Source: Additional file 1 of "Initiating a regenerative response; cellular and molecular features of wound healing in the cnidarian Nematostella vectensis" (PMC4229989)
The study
The authors injure juvenile polyps of the sea anemone Nematostella vectensis, by puncture or by cutting across the oral-aboral axis, and study the cell behaviour, signalling and gene expression that follow.

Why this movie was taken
It is part of the basic description of live puncture wounds. A glass needle was passed through ectoderm and endoderm in the aboral part of the animal, between the base of the mesenteries and the aboral tip; such punctures span both sides, making two wounds. One living polyp is held by suction pipettes (entering from below) under a sealed cover slip. Single panel, greyscale, apparently transmitted light; no stain or drug is mentioned for this movie. A blue arrow labelled "Injury Site" marks the wound in the opening frame. The caption gives 2 to 6 h after injury, one photo every 15 s; no clock or scale bar is visible in the frames supplied, and the file repeats frames.

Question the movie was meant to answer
How do the wound region and the shape and movements of the whole body behave over these hours after a puncture?

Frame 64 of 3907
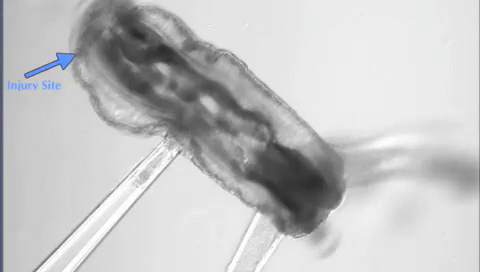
The juvenile polyp is a two-layered tube: an outer ectoderm and an inner endoderm, separated by mesoglea, enclose a fluid-filled gastric cavity. Blurred tentacles mark the oral end, and the dense mass just behind them is probably the pharynx, continuing into the dark, folded mesenteries that run toward the wounded aboral end. In *Nematostella*, endodermal epitheliomuscular cells supply circular muscle in the body wall and longitudinal muscle in the mesenteries. Working against the enclosed fluid, these muscles shorten, narrow or inflate the animal. A through-puncture opens both layers, so it threatens the epithelial barrier and the pressure this hydrostatic skeleton depends on. The movie asks how the polyp moves and holds its shape while the wound region is repaired.

About two hours after injury by the caption, the polyp still has a coherent column with pale space between body wall and mesenteries, so it has not collapsed. The aboral wall bulges and is scalloped, suggesting partial contraction and slack tissue, though the suction pipette at the adjacent indentation probably contributes to the shape. At the marked site no open hole or escaping tissue is resolved, but the blurred aboral tip and low magnification mean that closure cannot be judged, and the second wound is not identifiable.

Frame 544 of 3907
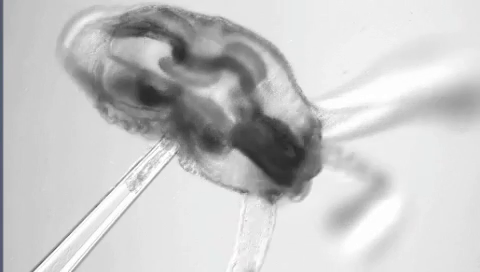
The polyp repeatedly jerks its oral end inward and re-extends it. The opening view is a still held for about a quarter of this interval, so the live part lasts roughly 23 minutes. At least four times, a few minutes apart, the dark pharynx is pulled deep into a shortened, widened body, then returns to the oral margin within about a minute. The column turns about its held side each time. Tentacles stay outside, some gathered into a bundle, so these are partial withdrawals. Such speed fits the mesentery retractors, which in *Nematostella* are fast muscles (PMC10060217); the trigger is unknown.

Between withdrawals the nearly straight mesenteries buckle into loops, and the column becomes on average shorter and slightly wider. The aboral end is drawn and crumpled, then fills into a pale, rounded dome. Late on, a ring near it gathers the mesenteries and sets off a small bulb, probably by circular muscle. Fluid is therefore still pushed into the wounded end. That suggests any leak is small, but does not prove closure, since the wound itself is not resolved and the dome is often out of focus.

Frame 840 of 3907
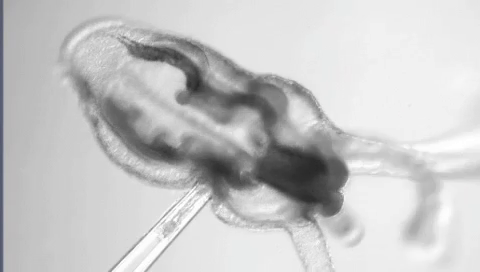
The polyp is shifting gastric fluid along the column by repeatedly pinching and reopening it, over about 18 minutes if frames are evenly repeated. In the first ten minutes, rings tighten several times, sometimes close to the aboral tip and sometimes at mid-column. Each crowds the mesenteries together and sets off a swollen, pale aboral lobe, then opens. A lull of about five minutes follows, with a compact, rounded column. Two more deep constrictions come close together, the aboral end bending sharply, before the column relaxes into the longer form now visible.

Circular endodermal muscle probably makes these rings. Suction may deepen the pipette side, but cannot easily explain the opposite indentation, its coming and going or its changing level. They resemble peristalsis in uninjured *Nematostella*, though views tens of seconds apart cannot fix a wave direction.

The aboral lobe stays inflated while constricted, strengthening the case against a large leak, but the wounds remain unresolved. With the column extended, one mesentery runs nearly straight while its neighbour still loops, so mesenteries do not lengthen uniformly. The final displacement of the animal is partly a pipette shift.

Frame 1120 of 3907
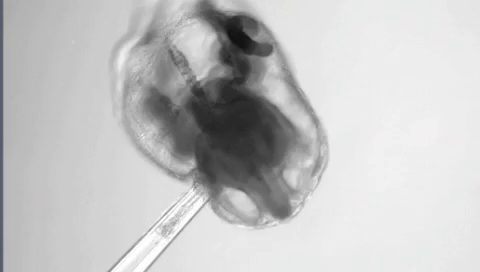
The polyp has just withdrawn its oral end for the third time in these 17 to 19 minutes (assuming even frame repetition), with bouts of squeezing in between. Early on, waists tighten and relax while the oral end stays out. About seven minutes in, the body suddenly shortens and the pharynx is pulled in, though the tentacles remain outside; within half a minute the column is long again. The aboral end is then drawn to a small nub, and a ring sets off a round, pale bulb.

A second withdrawal makes the body almost spherical, leaving only tentacle ends protruding, and reverses in about a minute. Rings appear again at mid-column and near the aboral tip. The final contraction takes under a minute: the column collapses with one tentacle still out, then that disappears too and the pharynx sits deep in a compact body. Fast tentacle and mesenterial retractors fit this; the curled mesentery fits such shortening. The animal has also turned, so which internal folds are infolded tentacles is unclear.

Pale fluid spaces remain beneath the wall throughout, so repeated contraction has not visibly emptied the cavity. The wound sites cannot be followed through the turn.

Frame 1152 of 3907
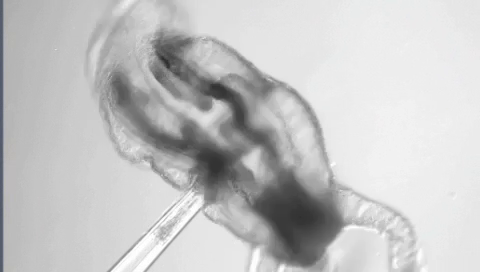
The polyp reverses its withdrawal, re-extending the oral end and pushing out its tentacles within about two minutes, assuming even frame repetition. The first step is fastest: within roughly one or two photographs the pharyngeal mass moves from deep in the body to the oral margin, the column lengthens and the first tentacles emerge. This quick recovery supports the earlier reading of a retracted oral end rather than mainly a change of view.

The mesenteries partly uncoil as the column narrows, which fits relaxing retractors while circular muscle probably squeezes fluid orally. Anemone tentacles are hollow and open into the gastric cavity, so this fluid can inflate them; one now arches out as a long tube with a pale core. A shallow indentation also forms in the wall opposite the pipette, perhaps a new ring contraction, while the pipette-side wall wrinkles.

The cavity still transmits enough pressure to extend a tentacle, but the aboral end is blurred and wound closure remains unresolved.

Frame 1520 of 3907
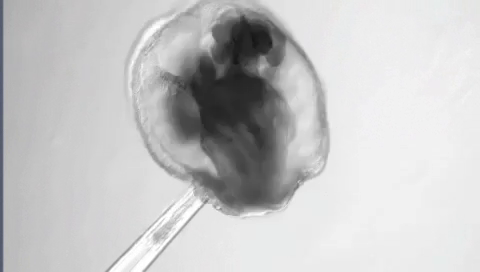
The polyp settles from vigorous squeezing into a long, quiet extension, then suddenly withdraws its whole oral end. For the first six or seven minutes of about 24 (assuming even frame repetition), shallow ring contractions notch the wall opposite the pipette and the column bends and swings. For the next 16 minutes or so the tentacles stay inflated, the lobed pharyngeal lips show at the mouth, and the column and gently waved mesenteries change little. The squeezing is therefore intermittent.

At the very end, within about half a minute, the tentacles vanish and the body becomes a ball, with no visible squeeze leading up to it. The dark pharynx lies centrally, with lengthwise folds between it and the closed-looking oral end, probably infolded tentacles and oral wall. Dark lobes crowded aborally are probably bunched mesenteries. Strong shortening by the mesenterial and tentacle retractors would produce this; the trigger is unknown, and the pipette has not visibly moved.

The ball is wider than the column was, with fluid still beneath a smooth wall, so much of the fluid was redistributed rather than lost. No jet or outpocketing appears aborally, but the wounds remain unresolved.

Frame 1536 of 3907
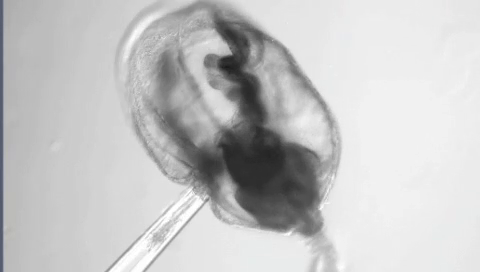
The polyp begins re-emerging from its ball, again with one fast step followed by slower adjustment, all within about a minute if frames are evenly repeated. In the first one or two photographs the dark pharynx shifts orally, the lengthwise folds disappear, and a pale, curved tube, probably a tentacle, appears outside the oral margin. The bunched dark tissue behind the pharynx draws out into a wavy mesenterial cord reaching aborally. This supports reading that mass as retracted mesenteries, although a slight roll of the body may contribute.

Retractor muscles have probably relaxed, letting pressurised fluid push the oral end outward. Recovery is incomplete: the column remains broad and the pharyngeal mass stays mostly inside, while a small dark lobe, perhaps a pharyngeal lip or tentacle base, slowly protrudes at the margin.

The aboral wall is briefly notched, then fills into a smooth dome. Fluid evidently still inflates the wounded end, with no visible outflow, but the punctures remain unresolved.

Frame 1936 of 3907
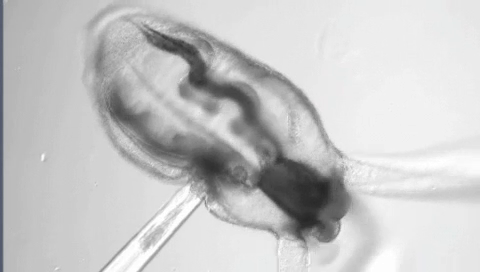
The polyp re-extends its oral end within about a minute and settles within about four (assuming even frame repetition), then mostly holds its extended form for the remaining 22 or so. As it emerges, a ring narrows the aboral column beside the pipette, which probably helps push fluid orally. The pharynx then settles as a compact mass with lips at the mouth, and several tentacles fill into wide, pale tubes. Retractors probably stay relaxed while wall tone keeps the gastric fluid pressurised. The mesenteries keep almost the same waves for long stretches, so these probably reflect slack, folded tissue rather than active shortening.

Two short bouts interrupt the hold, each lasting a few minutes. In both, the aboral column swings about its held side and the wall near the pipette crumples; in the later one, the aboral end is briefly drawn to a point before refilling. Uneven contraction of longitudinal and circular muscle could bend and pinch the column this way. Individual tentacles also narrow and wrinkle at times, then refill.

The aboral end finishes as a broad dome. The animal thus regains and sustains inflation after withdrawal, arguing against a large persistent leak, but neither puncture is resolved.

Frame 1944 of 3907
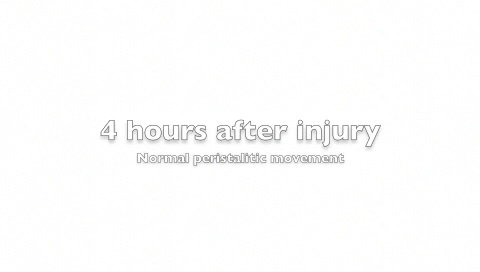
The polyp is not visible here, so no new movement or healing can be read. A title card replaces it, giving 4 hours after injury and naming what follows "normal peristaltic movement". The time falls where even frame repetition across the 2 to 6 h caption would put it, so it supports the intervals estimated so far.

The heading is the authors' interpretation. In *Nematostella*, peristalsis means that a ring of contracted circular muscle travels along the column and moves gastric fluid. The waist constrictions in the first two hours resembled this, but they were interspersed with whole-body withdrawals and long quiet holds, and no wave direction was established. The heading may mean that the authors see more regular activity from now on.

Constrictions that travel through the wounded aboral region without fluid escaping would suggest that the wall there can bear pressure again, though they would not show how either layer closed.

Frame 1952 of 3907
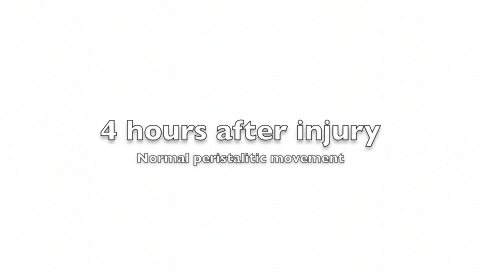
The polyp is still hidden behind the 4-hour title card, so this interval shows nothing about its movement, its gastric fluid or its wounds. The card takes up frames that are not photographs of the animal, so they should not be counted as biological time. Any difference in posture when the polyp returns could reflect an unshown gap and cannot be timed from here.

The last view before the card remains the reference: an extended column, fluid-filled tentacles and a broad aboral dome, with neither puncture resolved.

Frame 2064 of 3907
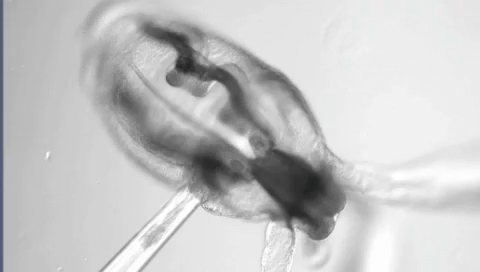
The polyp enters the 4-hour segment well inflated: its broad, rounded aboral column holds clear fluid spaces around the mesenteries, and several tentacles are extended as pale tubes. The pharynx forms a compact dark wedge with lobed lips at the mouth, so the oral end is not withdrawn. Retractor muscles are probably mostly relaxed, with wall tone keeping the gastric fluid under pressure.

One mesentery remains a thick, wavy cord with rounded side lobes, probably folds of its free edge, while a thinner line beside it runs nearly straight. Together they fit the earlier reading of slack tissue that lengthens unevenly.

This first view cannot show peristalsis. The wall dips beside the pipette, but the opposite wall tapers smoothly, so suction or the body's natural taper explains it as well as a ring contraction. The sustained inflation again argues against a large leak, but the aboral tip is blurred and neither puncture is identifiable.

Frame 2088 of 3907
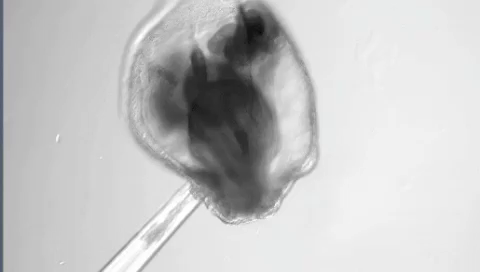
The polyp snaps into a ball again, so whole-oral-end withdrawals continue after 4 hours and the "normal peristaltic" heading does not cover everything it does. For the first minute or so, if frames are evenly repeated, changes are small: the oral column swells while a shallow dip forms and fades in the wall opposite the pipette, perhaps a weak ring contraction, and the pharyngeal lips begin to draw in.

The collapse then takes about one photograph interval, after which the ball barely changes. The tentacles vanish, the dark pharynx sits centrally, lengthwise folds run to a puckered oral end, and the mesenteries bunch aborally. Such speed fits the mesenterial and tentacle retractors, fast muscles in *Nematostella* that contract about 50 times faster than its circular muscle (PMC10060217). The trigger is unknown; the pipette stays put.

Broad fluid spaces remain beneath the wall, so the sudden pressure did not visibly empty the cavity. No outflow is seen, but the aboral edge is partly out of view and neither puncture is resolved.

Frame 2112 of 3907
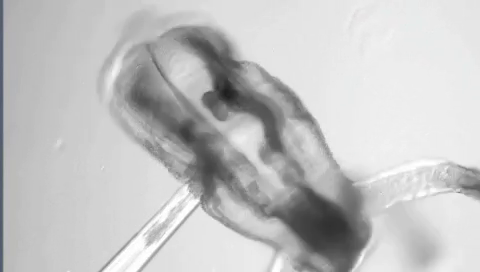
The polyp re-extends from this withdrawal in about a minute and a half, assuming even frame repetition, in two stages. Within roughly one photograph the ball lengthens, the pharynx shifts orally and one short, wrinkled tentacle emerges. The pharynx and column then pause, still broad, before the last few photographs draw the mesenteries out into waved cords and bring the pharynx to the oral margin.

Retractors probably let go first, while the later narrowing of the column suggests that circular muscle then squeezes fluid orally. The tentacles fit this: the first has a thick, creased wall around a narrow core, whereas the one visible at the end is a wide, pale tube, as expected of hollow tentacles filling from the gastric cavity.

A notch forms in the aboral wall opposite the pipette, perhaps local contraction, but no travelling ring is visible. The aboral end bends and narrows without visible outflow, so it still holds fluid, though neither puncture is resolved.

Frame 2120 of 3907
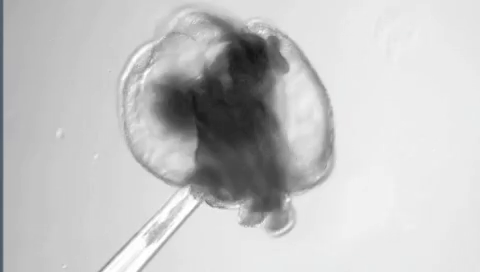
The polyp contracts into a ball again, within about half a minute (assuming even frame repetition) and before it had settled from its last re-extension. The interval spans only about two photographs, so this again fits fast retractor muscles, which evidently can fire again within about two minutes of the previous withdrawal. The trigger remains unknown, and the pipette has not moved.

The withdrawal looks less complete than the one just before. The long tentacles are gone, but two short, pale-rimmed lobes still project from the oral end, probably shortened tentacles, though pharyngeal lips are possible. A broad dark mass now runs nearly the whole body length, probably the pharynx, infolded oral tissue and bunched mesenteries overlapping in this view.

The fluid pushed aside widens the body, leaving large pale spaces beside this mass. The aboral wall bulges between indentations, perhaps where shortened mesenteries pull on it. No jet or escaping tissue appears there, so the wall apparently withstands another sudden squeeze, but neither puncture is resolved.

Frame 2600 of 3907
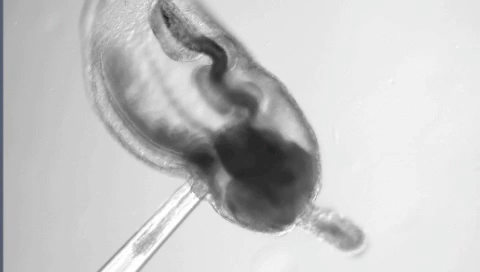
The polyp works its column hard as a fluid pump while keeping its oral end retracted for the whole half hour (assuming even frame repetition). As it lengthens from the ball, rings tighten at least four times in about five minutes, at mid-column and farther aborally. The deepest gather the mesenteries into a narrow neck and blow the aboral half out into a large, pale balloon; circular muscle probably makes them. Weaker rings follow as the column lengthens. This fits the peristalsis heading, but the ring jumps between levels in successive views, so no wave direction can be given.

About 20 minutes in, within half a minute, the polyp contracts into a ball as round as any before it, its one visible tentacle shortening but staying out at first and the mesenteries bunching aborally. It lengthens over the next minute or so, and several more rings set off the aboral lobe. The last eight minutes are quiet. The pharynx stays inside with only one tentacle clearly out, so some retractors probably remain contracted and other tentacles infolded.

The aboral lobe holds fluid under strong squeezing, again arguing against a large leak; the tip ends out of view and neither puncture is resolved.

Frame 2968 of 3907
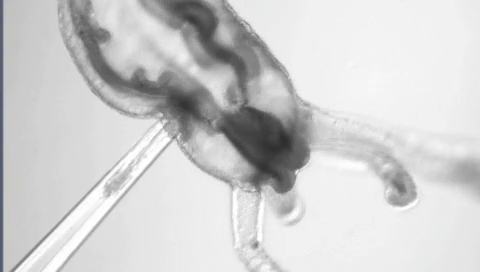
The polyp ends its long partial withdrawal and unfolds its oral end, mostly within the first seven or eight minutes of about 24 (assuming even frame repetition). It first shortens and widens briefly, and a waist then tightens at the level of the pharynx, perhaps the squeeze that starts the unfolding. The dark mass filling the oral column resolves into crumpled lobes at the margin, then shrinks to a compact pharynx as several tentacles emerge. This supports the suggestion that much of that mass was infolded oral tissue and tentacles.

Retractors have probably relaxed, letting gastric fluid press outward as tentacles fill into pale tubes. The wall opposite the pipette stays wrinkled for several minutes before smoothing, so slack tissue takes up tension more slowly than the tentacles emerge. The polyp then mainly holds its extension, with a few short bends. The last displacement is a pipette shift.

The aboral end is now in focus for much of the hold and stays inflated. A shallow notch persists in its outline just beyond the end of the pipette-side mesentery, on the marked side and in the region punctured. It could be the healing wound, but a mesentery attachment is as likely; nothing protrudes or escapes there.

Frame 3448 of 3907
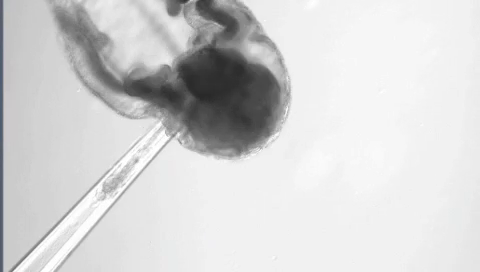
The polyp withdraws twice in this half hour, first partly and briefly, then completely. Some seven or eight minutes in, if frames are evenly repeated, the aboral column bends and pinches, and the pharynx is then suddenly pulled inward while the tentacles stay out. It returns over about two minutes, the tentacles swinging into line with a tapered oral column before spreading again. An extended hold of about ten minutes follows, with the mesenteries keeping similar waves.

The second withdrawal takes about half a minute or less. Every tentacle disappears and the body becomes a ball, as expected of fast retractors; the trigger is unknown. The ball persists for about three minutes and contracts again before easing. The pharynx then becomes distinct from a paler oral mass, probably infolded tentacles and wall, with one mesentery tightly looped beside it.

Over the last six minutes the aboral column lengthens and refills with clear fluid although the oral end stays in. Mesenterial shortening has therefore partly relaxed, while oral retractors probably stay contracted. Refilling again argues against a large leak, but the aboral tip lies out of view throughout, so wound closure cannot be judged.

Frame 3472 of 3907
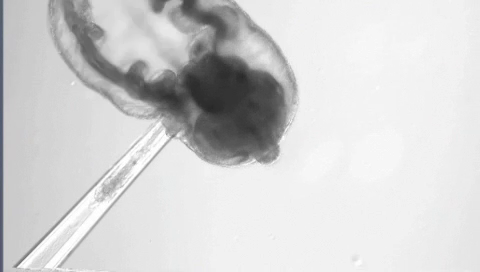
The polyp squeezes its oral end once more, then begins to push it back out, all within about a minute and a half if frames are evenly repeated. Within about one photograph of the start, the wall opposite the pipette crumples inward and the clear space between it and the retracted mass nearly disappears, probably a brief contraction of oral and column muscle. By the next photograph or so the wall has sprung back and gastric fluid fills that space again, which keeps widening.

Eversion follows more slowly. The oral margin flattens into a corner, then a small dark knob protrudes there, probably a tentacle tip or infolded oral tissue. The pharynx barely moves, so most retractors probably remain contracted while fluid pressure starts to unfold the margin, unlike the earlier recoveries, which opened with a fast step.

The pipette-side column wall crumples, then fills out smoothly by the end, so the cavity still holds pressure. The aboral tip remains out of view.

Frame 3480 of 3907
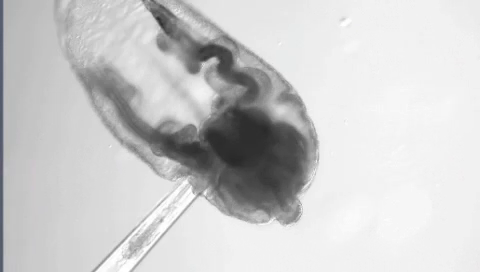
The polyp continues its slow eversion, with little progress in roughly half a minute (about two photographs if frames are evenly repeated). The knob at the oral margin is slightly larger and rounder, which fits gastric pressure pushing out a tentacle tip or infolded tissue, but the pharynx keeps almost the same place relative to the held wall. Most oral retractors therefore probably still resist. The large displacement of the animal is a shift of pipette or view, not locomotion.

That shift exposes more of the aboral column, which is broad and still holds clear fluid between its mesenteries. One mesentery is thrown into a thick loop beside the pharynx but runs straighter farther aborally, so the slack is gathered near the retracted oral end. A dark fold now narrows the clear space beside the pharynx, perhaps a neighbouring mesentery or a local infolding of the wall.

The fluid-filled column again argues against a large leak, but the aboral tip remains out of view and neither puncture is resolved.

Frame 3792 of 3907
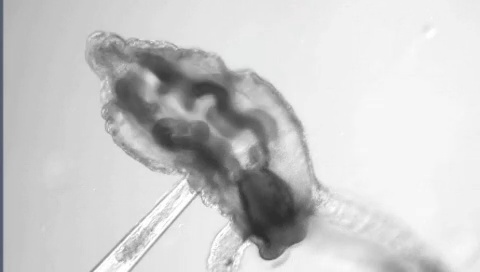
The polyp completes its slow eversion while squeezing its wounded aboral end, over about 20 minutes if frames are evenly repeated. The knob lengthens over the first six or seven minutes into a pale-walled tube, so it was a tentacle tip, emerging while the rest stayed infolded. The rest unfolds in the next five minutes or so, during a bout of bending in which a waist sets off a pale aboral lobe and the aboral end is then drawn to a narrow tip. Meanwhile the dark mass resolves into a compact pharynx, lips and several tentacles. Aboral squeezing probably drives fluid orally and helps evert them as the retractors let go, although timing alone cannot prove this.

For several minutes the polyp then holds still, its column narrower and its wall crumpled, probably slackened as fluid fills the tentacles. In the last two minutes squeezing resumes: the aboral end contracts to a wrinkled nub, swells again, and ends as a nub with the mesenteries crowded behind it, while the wall opposite the pipette bulges smooth. This resembles peristalsis, though no wave direction is resolved.

No jet or extruded tissue appears, but the body looks smaller, so some loss through mouth or wound cannot be excluded.

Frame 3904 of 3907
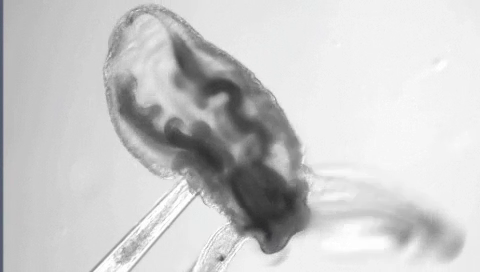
The polyp releases its aboral squeeze and refills the wounded end, mostly within the first minute or so of about seven (assuming even frame repetition). The wrinkled nub opens into a smooth, pale dome and the crowded mesenteries spread apart. Meanwhile the oral bulge opposite the pipette flattens, and the clear space beside the pharynx briefly shrinks. Aboral muscle has probably relaxed, letting gastric fluid flow back from the oral column.

The tentacles stay extended throughout, so this is not another withdrawal. A few minutes later a notch indents the aboral wall opposite the pipette and vanishes within about a minute, probably a local contraction; no travelling ring is resolved.

Such quick refilling suggests the earlier shrinkage was mainly redistribution, weakening the case for fluid loss. The aboral tip, now in view, has a continuous outline without outflow or protruding tissue. By the end, the wounded region withstands repeated squeezing and inflation, but neither puncture is identifiable, so closure of the two layers remains unshown.

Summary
The polyp is a two-layered hydrostat: circular muscle probably squeezes gastric fluid along the column, while retractors in the mesenteries and tentacles pull the oral end inward. Times assume that the moving frames on each side of the 4 h card cover two hours evenly.

Between about 2 h 10 and 2 h 20 the polyp made at least four partial withdrawals, each reversed within about a minute, then pinched its column repeatedly, setting off a swollen aboral lobe. Three more withdrawals came near 2 h 53, 3 h 00 and 3 h 04. Squeezing gave way to a quiet extension, broken by a sudden ball near 3 h 31 and two short bouts of bending. Two balls followed in quick succession just after 4 h, then strong rings and another ball near 4 h 24, with the oral end inside until about 4 h 40. A partial withdrawal near 5 h 07 and a full one near 5 h 21 followed; the latter took about 24 minutes to reverse. The aboral end was squeezed to a nub twice near 5 h 51 and refilled. The polyp ended extended and inflated, with no outflow or protruding tissue seen.

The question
The movie answers this partly. It shows whole-body behaviour clearly: extended holds (frames 1380, 2968), partial withdrawals (323, 960, 3095), balls (1058, 1520, 2087, 2122, 2423, 3312) and rings or aboral squeezes (694, 981, 2171, 3795). Withdrawals and rings occur on both sides of the "normal peristaltic movement" card, and active bouts alternate with quiet ones. Rings appear at different levels, but the views checked are nearly half a minute apart and cannot fix a wave direction.

The wound region is answered poorly. The marked site (64) shows no resolved hole, and the aboral end is often blurred or out of view. A shallow notch on the marked flank (2773 to 2948) is a candidate site only. Sustained inflation argues against a large persistent leak, but a continuous outline (3904) does not establish that both layers closed. Without an uninjured, similarly held polyp, no movement can be attributed to injury.

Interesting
The wounded end already holds fluid soon after 2 h. Contracted wall or a plug may seal it before epithelial repair; in the study's companion movie of hours 1 to 3, tissue labelled as mesentery bulges at the injury. Other work puts visible puncture closure at about 4 h and closure after amputation at 4 to 6 h, and warns that contraction can mimic closure (PMC4691047). Young polyps can also vent pressure through an aboral valve (PMC13089338), so an escape of fluid would not have to come from the wound. I am confident of the inflation, not of the seal. Gently compressing polyps and watching where nematosomes leave would test it.

Withdrawal can take about half a minute or less, as expected of retractors some 50 times faster than circular muscle (PMC10060217), but recovery ranges from half a minute (960) to over half an hour (2122 to about 2700). Slow recovery could reflect sustained nervous drive, fatigue or suction. It was completed during a bout of aboral squeezing (3613 to 3683), so pumping may help eversion. The timing is fairly sure, the cause unknown. Muscle calcium reporters in held injured and uninjured polyps would separate these.

Neighbouring mesenteries differ: one runs nearly straight while another loops (840, 2064), and slack gathers near the pharynx (3480). Retractors may be controlled separately, or the loops may be passive folds or an effect of viewpoint. I am moderately sure of the difference, unsure of the cause. Three-dimensional imaging of a retractor-muscle reporter could tell active shortening from folding.

